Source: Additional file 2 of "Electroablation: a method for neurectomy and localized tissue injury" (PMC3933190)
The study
The authors develop a method that delivers current pulses through a fine tungsten microelectrode to damage a small area of tissue in living zebrafish, and use it to study degeneration, regeneration and inflammation.

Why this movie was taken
It follows immune cells live after injury to a single lateral line neuromast (a small sensory organ in the skin). The anaesthetised larva is compound transgenic Tg(cxcr4b:mRFP; mpx:GFP): neutrophils carry GFP and neuromasts carry red protein. Only the green channel is shown, in greyscale, so bright cells are neutrophils and the neuromasts are not seen. The protocol used two 8 µA pulses of 2 s each, on the third posterior lateral line neuromast (L3) according to the methods. The larva was embedded in agarose immediately afterwards and filmed under a fluorescence stereoscope. The field also includes the caudal hematopoietic tissue; neither it nor the wound is labelled in the frames. Single panel, one image every 30 s for 32 min, clock in hh:mm:ss. Scale bar 100 µm.

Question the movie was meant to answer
How do neutrophils in different parts of the field behave after electroablation of a neuromast?

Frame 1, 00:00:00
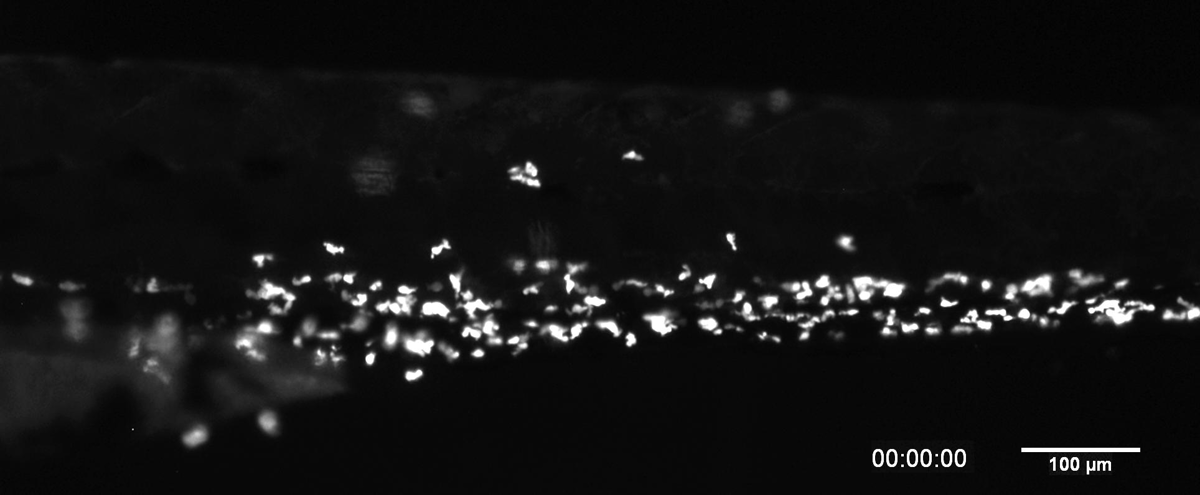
Neutrophils, made bright by GFP from the mpx promoter, are held here mostly as a reserve in the caudal hematopoietic tissue, the larva's blood-forming niche around the vein of the ventral tail. That is the most likely identity of the dense band of cells running along the tail behind the faintly glowing end of the yolk extension and gut. In zebrafish larvae generally, such neutrophils are retained partly by Cxcl12–Cxcr4 signalling, while others patrol the tissues. Damaged cells release cues such as hydrogen peroxide, ATP and chemokines, which polarise neutrophils and draw them through the interstitium. Ablating one neuromast tests which cells respond to a small local wound: those nearby, or the whole reserve.

Recruitment has probably already begun, because the larva was mounted after the pulses and clock zero therefore follows the injury. A tight group of about four neutrophils sits alone on the flank, near the level where lateral line neuromasts lie, and probably marks the ablated L3, although the neuromast itself is unseen. A few isolated cells, some elongated or lobed as in crawling neutrophils, lie between band and flank. Most of the population remains in the band. One frame cannot show whether any cell is moving, or where.

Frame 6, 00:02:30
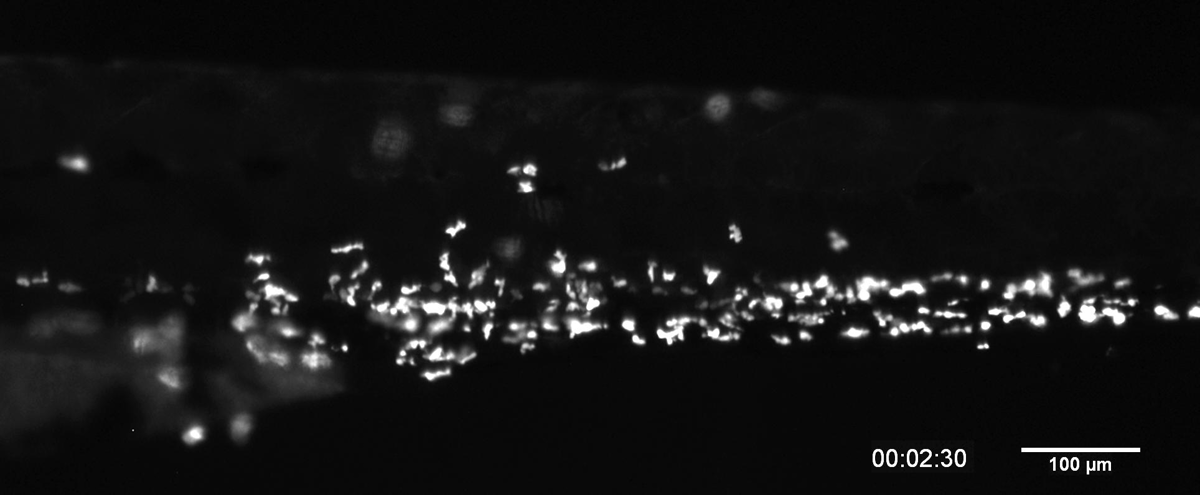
Neutrophils near the presumed wound are now crawling, and some head towards it, while most of the reserve stays in the caudal hematopoietic tissue. The flank cluster holds its place as its cells rearrange, resolving as about three bodies rather than four. That suits cells arrested at L3. The neighbour caudal to it bends into a hook and moves about 15–20 µm closer. Below and anterior, a cell just outside the band climbs about 20 µm towards the flank, with another stretched out behind it. These speeds, 7–9 µm/min, fit actin-driven interstitial crawling, probably guided by wound attractants.

One neutrophil enters along the flank from the anterior side and runs steadily tailward at nearly 30 µm/min, unusually fast, perhaps along an open tissue plane. Defocused cells at other depths also move, not all towards the wound, so basal patrolling contributes.

Beneath the wound and near the yolk extension, band cells elongate and reshuffle; farther caudally they mostly shift locally. Responsiveness may therefore fall with distance, but 2.5 minutes cannot establish that.

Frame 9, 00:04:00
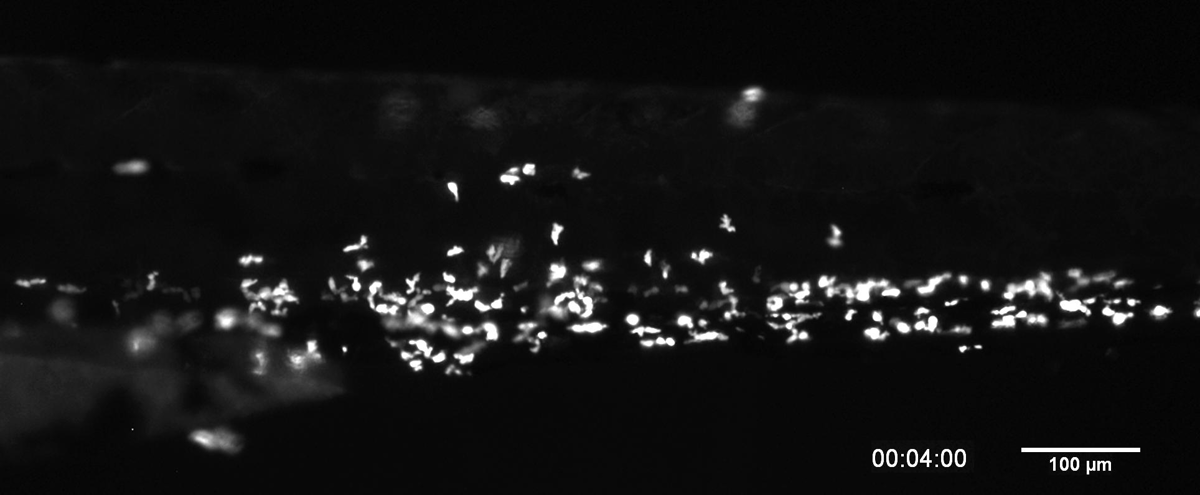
Neutrophils from several sides are converging on the presumed L3 wound, which strengthens the case for a local attractant. The caudal neighbour crawls about 27 µm toward the flank cluster, changing shape as it goes, and roughly a third of the gap closes. The anterior climber speeds up to about 20 µm/min and becomes a teardrop with its broad end leading, as expected of a polarised cell with an actin-rich front and a contractile rear. Its path is mainly dorsal, so it nears the cluster without aiming straight at it.

Directly beneath the wound, another neutrophil separates from cells at the band's dorsal edge and climbs, briefly forked, perhaps sampling two directions. The clustered cells rearrange but stay put, consistent with retention.

The fast anterior cell keeps running tailward at about 30 µm/min. Farther caudally, isolated cells move less and the band stays packed, so recruitment still looks local. Distant dorsal and ventral pairs draw together away from the wound, showing that not all motility here is wound-directed.

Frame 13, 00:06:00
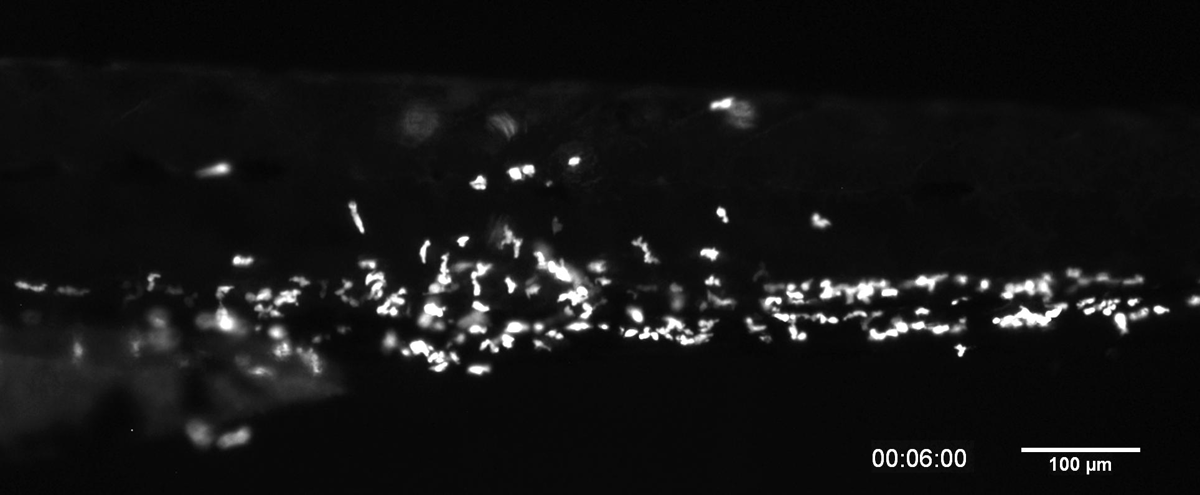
Recruitment around the presumed L3 wound is becoming more clearly directed. The anterior climber stops rising, elongates along the body axis and turns tailward, ending about 30 µm from the flank cluster. This turn suggests it is reorienting its actin-rich front along an attractant gradient. The neutrophil directly below climbs roughly 40 µm to near cluster level, shrinking and dimming as it probably changes depth, and a fainter cell appears behind it. The caudal neighbour rounds up and stalls short of the cluster, whose cells compact into two main bodies but stay put.

In the hematopoietic tissue beneath, cells stretch and reshuffle; one anterior cell leaves as a long rod, heading dorsally rather than straight to L3. The fast anterior runner continues at about 35 µm/min at the wound's dorsoventral level, perhaps following the lateral line, with some 250 µm left. Farther caudally, one isolated cell drifts anterodorsally at about 9 µm/min, but the band largely stays. The distant pairs separate again, so their meeting was transient.

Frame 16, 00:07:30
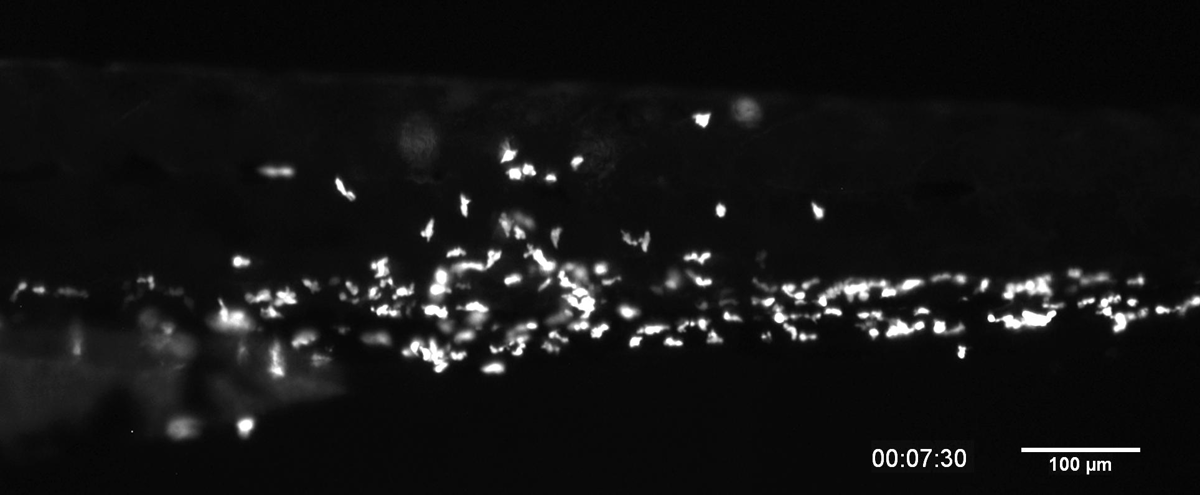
Recruitment is now producing arrivals at the presumed L3 wound. The anterior climber, after its tailward turn, covers about 34 µm at roughly 23 µm/min and reaches the dorsal-anterior edge of the flank cluster, supporting the idea that it reoriented along an attractant gradient. A defocused neutrophil, probably at another depth, closes in from the dorsal side until the two overlap. The cell that climbed from below brightens and sits beside the cluster, fitting the earlier suggestion of a depth change. The two central bodies stay put and the caudal neighbour remains stalled, so approach is not uniform.

Two more neutrophils climb from the hematopoietic tissue just anterior to the wound, at about 20 and 13 µm/min. The long rod, however, forks and drifts dorsally and anteriorly, away from L3, probably patrolling. The fast runner keeps about 34 µm/min, with 200 µm left. A dorsal caudal cell leaves its partner and heads anteroventrally, but the isolated cells beneath it shift only slightly, and the caudal reserve stays packed.

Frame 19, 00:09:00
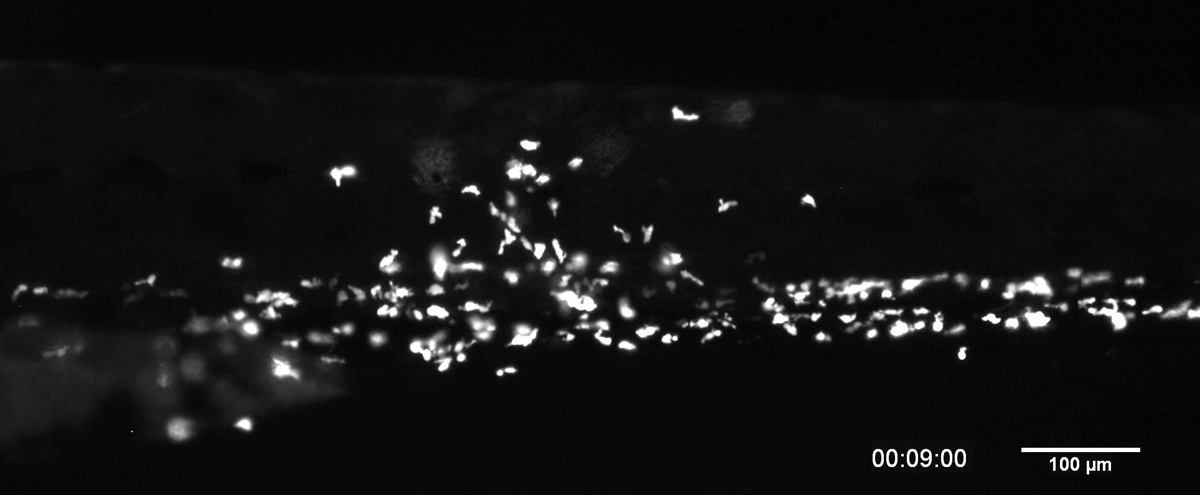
The hematopoietic tissue directly beneath the presumed L3 wound is now feeding a stream of neutrophils toward it. Several elongated cells form a column from the band's dorsal edge to within about 25 µm of the flank cluster, and some sharpen as they probably rise toward the skin. A separate cell climbs almost straight dorsally, about 23 µm at 15 µm/min. Attractant from the wound probably drives this; relay signals such as LTB4 from arrived neutrophils, known in other swarming settings, could add to it, but are not tested here.

At the cluster, the defocused neutrophil merges with the core, while the earlier climber slips past its dorsal edge, then slows sharply and stays near. Of the two anterior climbers, one turns tailward as its predecessor did; the other keeps rising. The fast runner, still near 35 µm/min, meets the forked rod cell about 145 µm short of L3.

Caudally, the dorsal cell crawls about 16 µm headward, while cells below mostly change shape and the reserve stays packed, favouring local recruitment.

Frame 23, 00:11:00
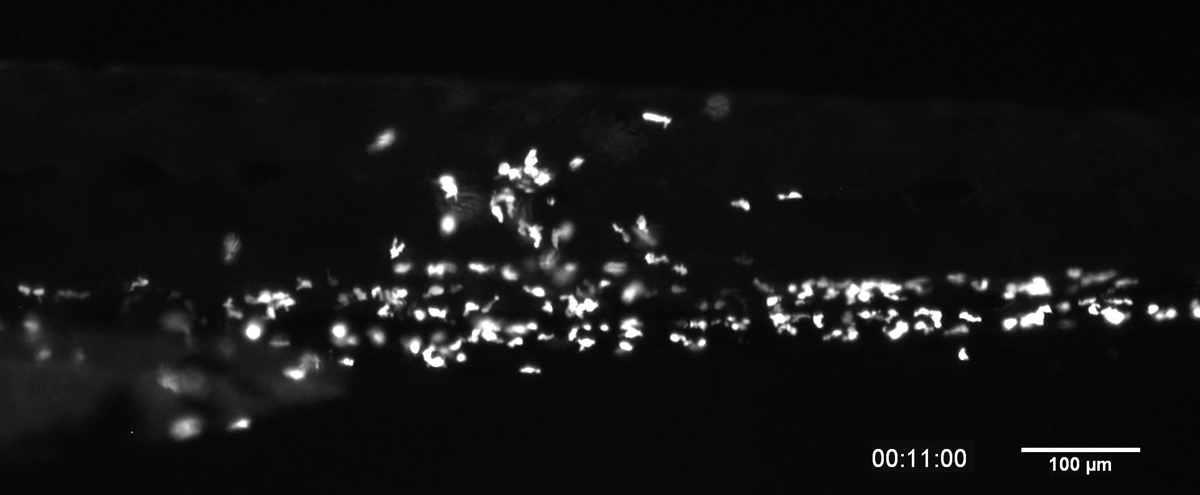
Neutrophils are now accumulating at the presumed L3 wound, and a second gathering forms on the anterior approach. The cell that overshot the flank cluster's dorsal edge turns back and stretches down into it, suggesting a cue that retains or recalls cells. The tailward-turning climber reaches the anterior edge, leaving several neutrophils arrayed around a dimmer centre. Beneath, the column from the hematopoietic tissue bunches into a horseshoe close below the cluster.

The runner and rod cell part after meeting. One, probably the runner, continues tailward at about 40 µm/min until it touches two climbers from the band some 60 µm short of L3; another cell climbs just below at 15 µm/min. Shared routes or neutrophil-to-neutrophil signals could explain this meeting. The other cell now heads dorsally and tailward, no longer away from L3.

Caudally, the dorsal cell keeps moving headward at 12 µm/min, but two isolated cells approach each other from opposite directions, and the packed reserve barely shifts. The caudal neighbour near L3 also remains stalled, so proximity alone does not guarantee recruitment.

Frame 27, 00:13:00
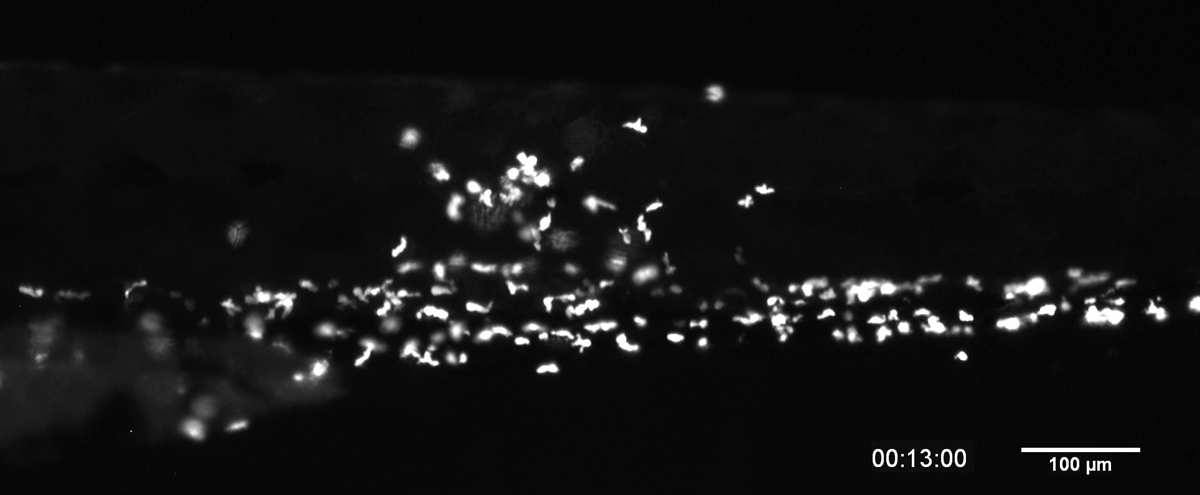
Neutrophil recruitment to the presumed L3 wound is broadening to its caudal side. Just caudal to the earlier column, a second file of cells leaves the hematopoietic tissue. A blurred, rod-shaped cell runs headward and dorsally at about 20 µm/min and meets a rounded, defocused neutrophil that had climbed from beneath the wound, dorsally and caudally, at about 15 µm/min. They sharpen together about 35 µm from the flank cluster's edge, as a broad head with a thin tail. This outline is probably two overlapping cells rather than one polarised crawler. Another cell climbs at about 14 µm/min.

Anteriorly, the gathering breaks up. One cell lunges tailward, then slows to about 5 µm/min some 35–40 µm short of the cluster, while its companion drifts dorsally and a third climbs slowly. The fast runner's identity is lost here, but no cell keeps its former pace, so local signals or crowding may slow arrivals. Part of the horseshoe joins the cluster's ventral edge; another cell backs out anteriorly, so retention is incomplete.

Farther caudally, two isolated cells creep headward at about 10 µm/min, a possible weak long-range response, but the packed reserve and the stalled caudal neighbour hold.

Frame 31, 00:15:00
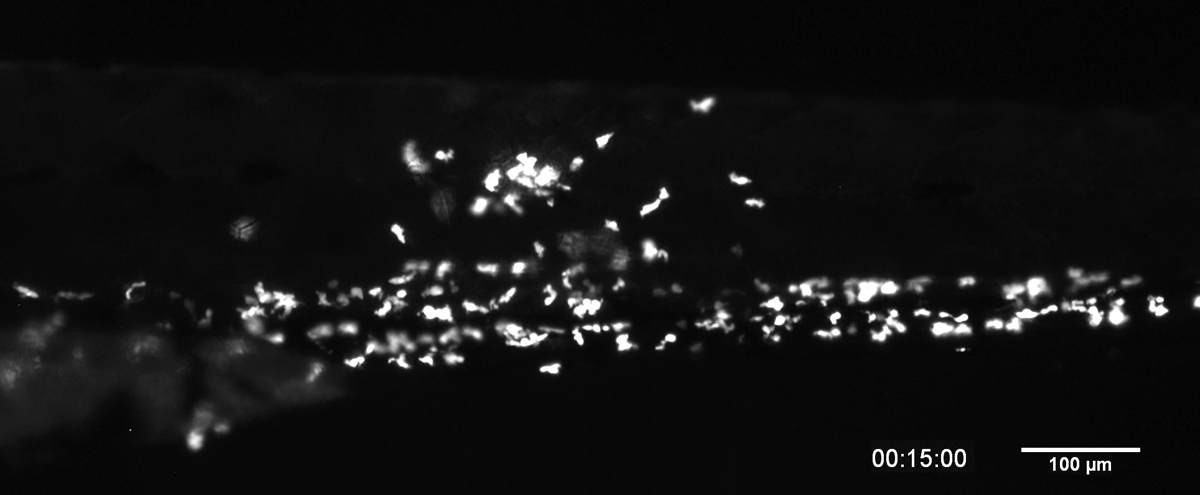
Neutrophils from the anterior approach, the ventral column and the caudal file are now merging into a denser cluster at the presumed L3 wound, so arrivals exceed departures. The pair that met on the caudal side moves about 25 µm headward at roughly 12 µm/min, but reaches the cluster's edge as a single small body; the other member dims or is hidden, so only one arrival is sure. The slowed anterior cells elongate, resume crawling tailward and join the near edge, so their slowing was a pause. Two cells climb from below to the ventral margin, leaving the tissue directly beneath much emptier; few band cells replace them, perhaps because the most responsive local cells have already left.

Farther out, a dorsal-caudal neutrophil moves about 29 µm toward the cluster, while the second file follows slowly. Responses remain mixed: a strongly defocused cell, probably deep, climbs on the wound's anterior side at about 24 µm/min, and two isolated caudal cells diverge. The caudal neighbour stays stalled and the distant reserve packed, again favouring local recruitment over general mobilisation.

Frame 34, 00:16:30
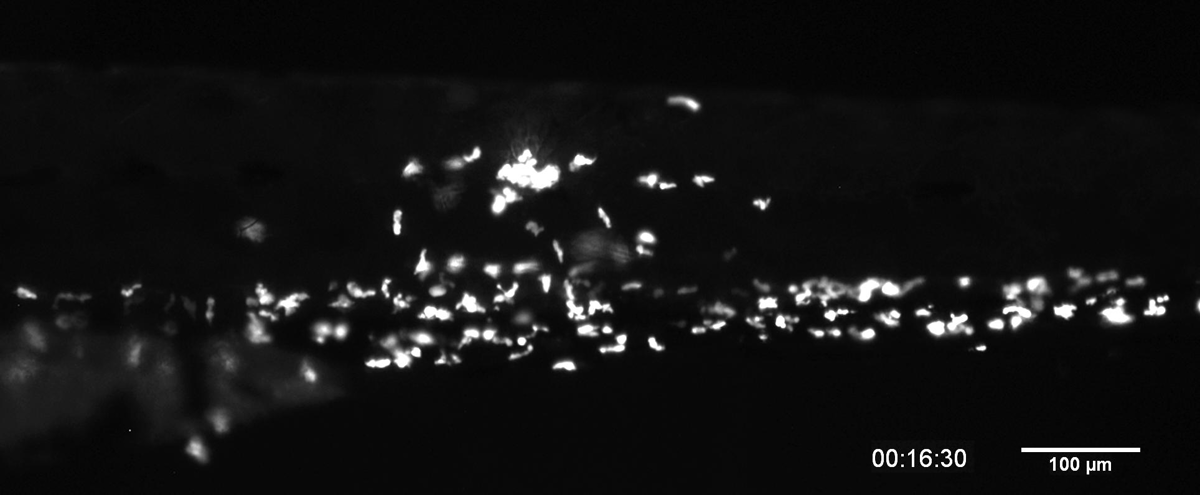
Neutrophils already at the presumed L3 wound pull together into one compact mass while more arrive. The central bodies close their gaps, and the cell at the ventral-anterior margin crawls about 15 µm to join cells touching the mass. This resembles swarming in other wounds, where chemoattractant relay and adhesion hold cells together, though neither is tested here.

Anteriorly, a neutrophil crawls about 23 µm tailward, close to the cluster. Behind it, a blurred body anterior and dorsal to the wound separates into two cells: one turns tailward after this neutrophil, the other stays. The deep, defocused climber is a different cell; it stops rising and lingers on the wound's anterior side, neither joining nor passing. Caudally, the dorsal cell pauses with a forked front, then lunges headward to contact the small stalled neighbour. A more distant cell runs about 29 µm headward at 19 µm/min, although its partner barely moves, so the catchment is widening unevenly.

Thin cells also leave the hematopoietic tissue below and slightly caudal to the wound, climbing at about 12 µm/min, so local supply is not exhausted, as I suggested earlier. The far caudal reserve remains packed.

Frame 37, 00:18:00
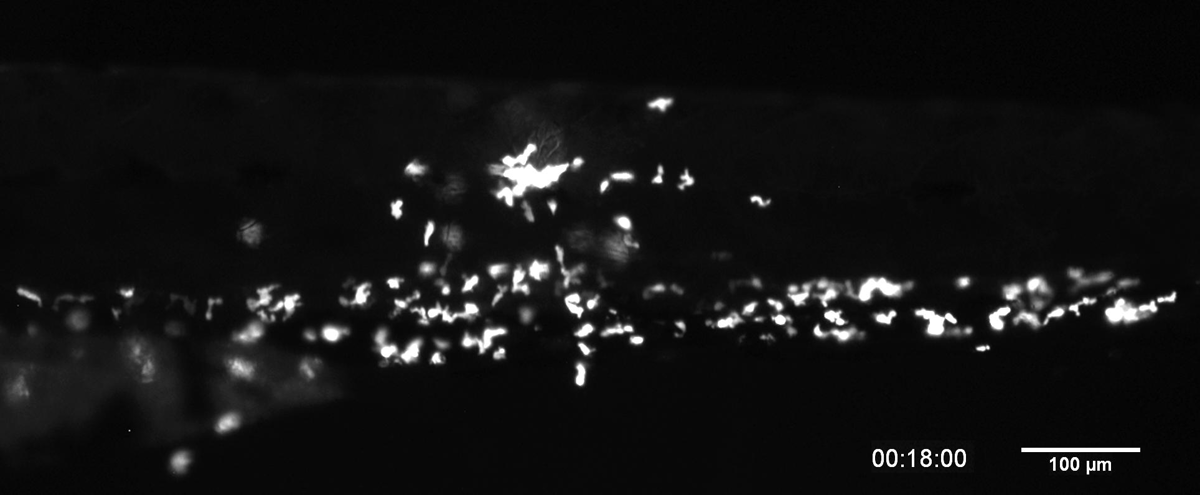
Neutrophils keep joining the presumed L3 wound from three sides, and these arrivals turn the compact cluster into a branched mass. Three of its lobes form where newcomers attach. The two anterior cells, one defocused, crawl tailward at about 20 µm/min and make the anterior lobe, while the ventral-anterior pair fuses with its margin. The dorsal cell that had contacted the small caudal neighbour is no longer there once a caudal lobe appears beside it, so that lobe is probably this cell arriving; the neighbour itself has not moved. Only the dorsal lobe seems to grow from cells already present. Branching therefore mostly records docking, although motility inside the cluster, perhaps a search of the debris, could add to it.

From below, a thin neutrophil climbs at about 24 µm/min to within roughly 20 µm, with a fainter one slower beside it. The caudal file advances unevenly headward, its leading cell at about 15 µm/min.

More cells lengthen and climb at the dorsal edge of the hematopoietic tissue, yet one at its ventral edge creeps away from the wound. The isolated caudal cell farthest out and the far reserve barely move, so the response remains graded by distance.

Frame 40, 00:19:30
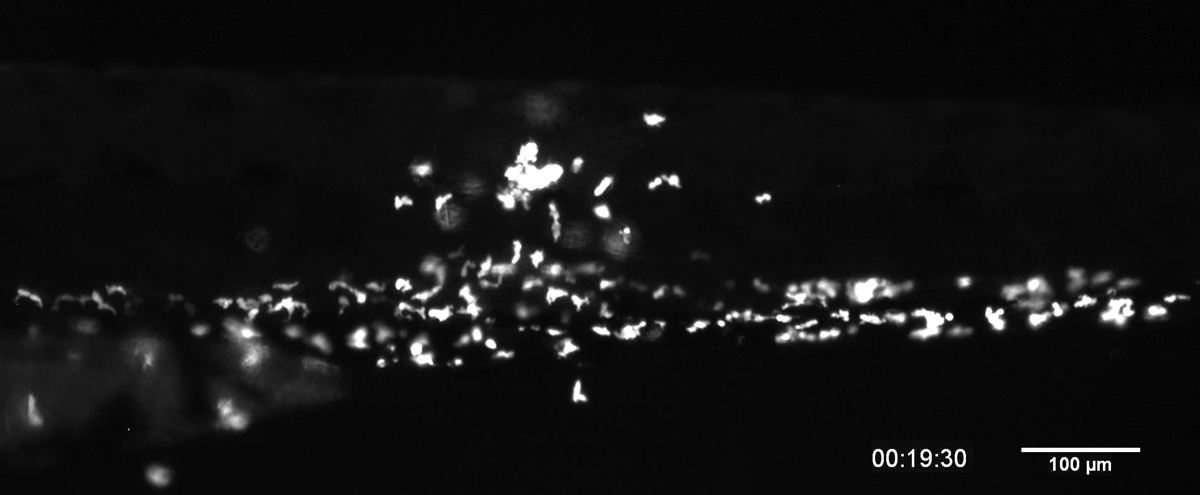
Neutrophils that have just docked at the presumed L3 wound settle into a tighter mass, so branching and compaction may simply follow arrival and packing. The anterior lobe is absorbed and the caudal one shortens, leaving the small caudal neighbour separate again, in the spot it has held for about 15 minutes. A dorsal lobe persists, and no large arrival occurs.

Recruitment continues around it. A thin cell from the hematopoietic tissue climbs steadily at about 24 µm/min, its front now about 20 µm from the cluster. Another anterior to it climbs at about 19 µm/min, then curves tailward like its predecessors, supporting steering toward the wound. On the caudal side, one cell moves headward and dorsally at about 13 µm/min and a dorsal one descends at 9, while the farthest isolated cell only rounds up. More cells rise from the band's dorsal edge, so local supply persists.

Two anterior neutrophils near wound level barely move, and the ventral cell continues away at about 11 µm/min, probably patrolling. The far caudal reserve remains packed.

